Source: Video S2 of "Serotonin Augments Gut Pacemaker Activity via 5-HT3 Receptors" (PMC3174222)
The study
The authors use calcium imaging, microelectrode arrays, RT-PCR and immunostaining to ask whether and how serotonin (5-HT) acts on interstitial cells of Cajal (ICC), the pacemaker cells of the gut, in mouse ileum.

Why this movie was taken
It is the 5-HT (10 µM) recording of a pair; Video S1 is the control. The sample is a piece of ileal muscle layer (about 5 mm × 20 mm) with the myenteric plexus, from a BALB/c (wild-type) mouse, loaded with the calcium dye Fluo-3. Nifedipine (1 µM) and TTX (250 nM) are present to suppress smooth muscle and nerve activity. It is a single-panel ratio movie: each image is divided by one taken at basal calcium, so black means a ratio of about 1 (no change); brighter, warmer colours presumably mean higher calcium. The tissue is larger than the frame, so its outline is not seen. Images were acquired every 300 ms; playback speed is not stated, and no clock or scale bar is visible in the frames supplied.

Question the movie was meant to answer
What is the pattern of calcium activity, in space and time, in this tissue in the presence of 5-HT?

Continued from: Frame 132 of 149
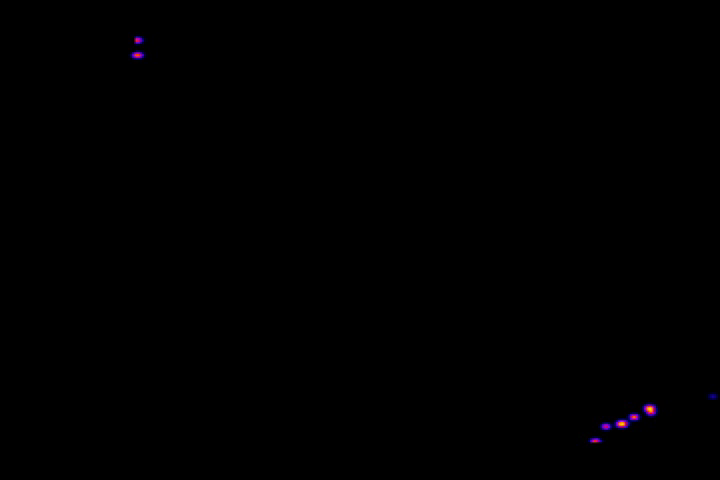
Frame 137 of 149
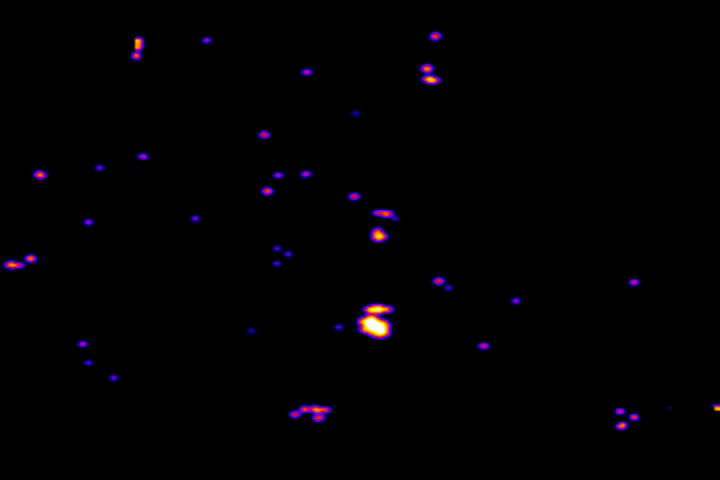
The ICC network has fired a fifth coordinated calcium event, nearly on schedule. The tissue was still basal in the image just before, so the onset falls in this one, about 33 movie frames or 6.5 s after the fourth. Five events at nearly even spacing suggest a rhythm set within the network, probably by store release and recovery, with nerve spikes and L-type entry blocked.

Many sites across the starting half are active but modest, while the middle releases most strongly, above all one large central patch. The far half is almost basal and the late corner silent, which matches the early phase of earlier events. The usual border group is active in the same image as the middle, so its lead cannot be resolved here and is under about 0.3 s.

The close pair on the starting side is brighter in the same places. Both members were absent in the preceding image, so they rise with the event rather than ahead of it. The flickering cluster has not filled out. Its slanting row has lost its strongest end, with two inner sites holding position, which fits flicker among fixed spots better than an elongated cell.

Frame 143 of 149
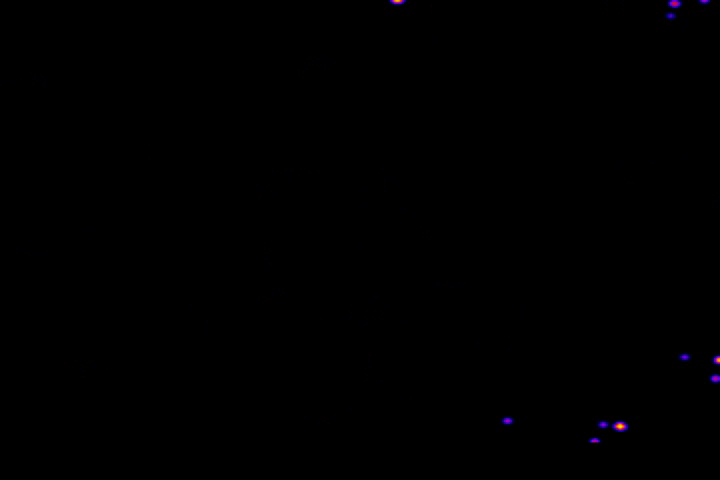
The ICC network completes its fifth calcium event and returns to near-basal calcium, with only traces left in the late corner. Release in the middle peaks one image after the last note, as large patches swell in place and the starting border fades. Within the middle, patches nearer that border then shrink first, leaving a narrow band parallel to it, as in the fourth event. This again fits a depolarisation front through coupled ICC, with each group ending its own release, though fixed local delays could repeat the pattern.

This is the smallest event so far, covering at its peak less than a third of the first event's area. The main central patches keep roughly 70 to 90% of theirs, while the starting border and far half have shrunk most. Weaker marginal release, or dye bleaching dropping weak sites below threshold, could each do this.

A few weak sites appear between the middle and the late corner while that corner is silent, where a group fired clearly in earlier events; they vanish as it rises. The flickering cluster fills out while the middle peaks, before the late corner rises, and now thins, so any recruitment need not come through that corner. The current quiet is probably another recovery pause.

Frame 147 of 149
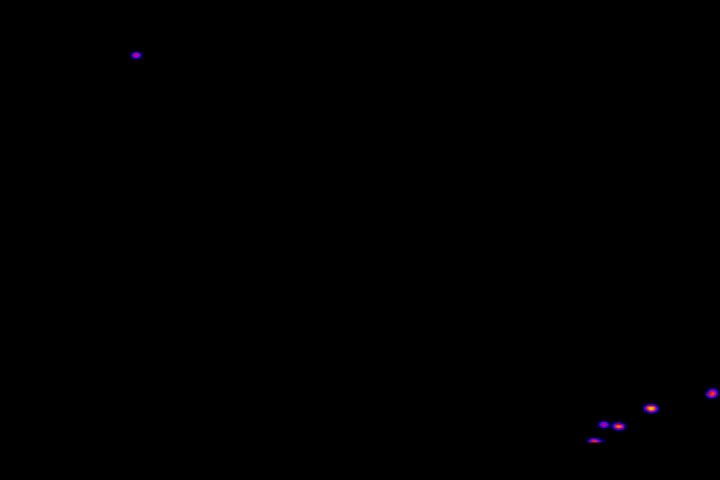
The ICC network has ended its fifth calcium event and is paused again, with most tissue at basal calcium. The late corner, the last region still high, clears by the next movie frame, so calcium again falls there last. Only about 10 movie frames, roughly 2 s, have passed since onset, against about 6.4 s between events, so a sixth is not due before the recording ends. Five nearly evenly spaced events that keep a near-to-far order fit one coupled network, probably paced by store release and recovery; its rhythm has held even as the events shrank. Whether 5-HT alters that rhythm needs the control.

A site on the starting side vanishes and returns in place, and two sites in the far interior flash once, without recruiting neighbours. In the flickering cluster, one strong site persists across three images while others return exactly where they were. The field-edge sites beside it also disappear and return with the late corner silent, so their earlier shared fall is weak evidence of recruitment. Fixed dim baseline spots could explain much of this.

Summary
ICC form a coupled network in the ileal muscle. From other work, calcium release from their stores opens Ano1 channels, and the depolarisation spreads as a slow wave. With L-type channels and nerve spikes blocked, the coordinated calcium rises here come mainly from ICC, probably.

In 5-HT the network fires five events, beginning near frames 9, 41, 72, 104 and 137. Every third movie frame is a repeat, so the spacing is 20–22 distinct images: about 6.4 s, or 9–10 per minute, if each is one 300 ms image. Calcium generally rises first on one side of the field, then in the middle, and last in one far corner, and clears in the same order. Each event crosses in about 1 s and clears in about 2 s; individual patches are active for about a second or less. Between events the tissue is near basal (frames 65, 90, 120, 147), probably while stores and IP3 receptors recover. The events shrink steadily: the fifth covers about 30% of the first one's area.

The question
In 5-HT, calcium activity is rhythmic and coordinated: nearly regular, brief events separated by longer quiet periods, each crossing the field in patches from the same side to the same far corner. Frames 9–15, 41–45, 72–83, 104–110 and 137–143 show the events; frame 45 shows the late corner still high as the middle clears. One border group leads the middle by about 0.3 s in four events (frames 9, 41, 72–74, 104); in the fifth the two rise together. Speed and true origin stay open without a scale bar or a wider field.

The control movie appears to show the same patches, with far less tissue above threshold and almost nothing in the far corner. Its events come about every 16 images (4.9 s), close to the 4.6 s reported electrically for mouse ileum in nifedipine and TTX (PMC3790767). So this pair shows wider activity at a slower rhythm in 5-HT. If display scale and baseline differ between the movies, the width comparison fails; one pair cannot establish an effect.

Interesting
1. The far corner releases late in every event. A group between it and the middle fires clearly in the first three events (frames 12, 44, 75) but is nearly silent in the last two, yet the corner still follows (frames 108, 140). The wave may cross weakly releasing ICC, enter from outside the field, or meet a local delay. I am sure of the timing, not the cause. Wider, faster imaging with a voltage dye or electrode array, and a cut between middle and corner, would test this.

2. The events shrink at the margins while the main central patches keep about 70–90% of their area, and the rhythm holds. Dye bleaching or baseline drift is a strong candidate, because the resting flicker thins too; fading 5-HT action is another, since 5-HT depolarises cultured small-intestinal ICC only transiently (PMC11012597). Confidence in the shrinkage is high, in its cause low. Raw fluorescence traces and a second 5-HT application would separate these. Kit or Ano1 staining of the same piece would show whether the central patches are dense ICC.

3. The flickering cluster never drives an event, but fills out during all five. Between events its sites recur in fixed places with no memory from one image to the next, as noise over dim baseline fluorescence would; a real calcium rise could still lift them during events. Confidence is moderate. Raw traces, then blocking IP3 receptors or gap junctions, would test it.

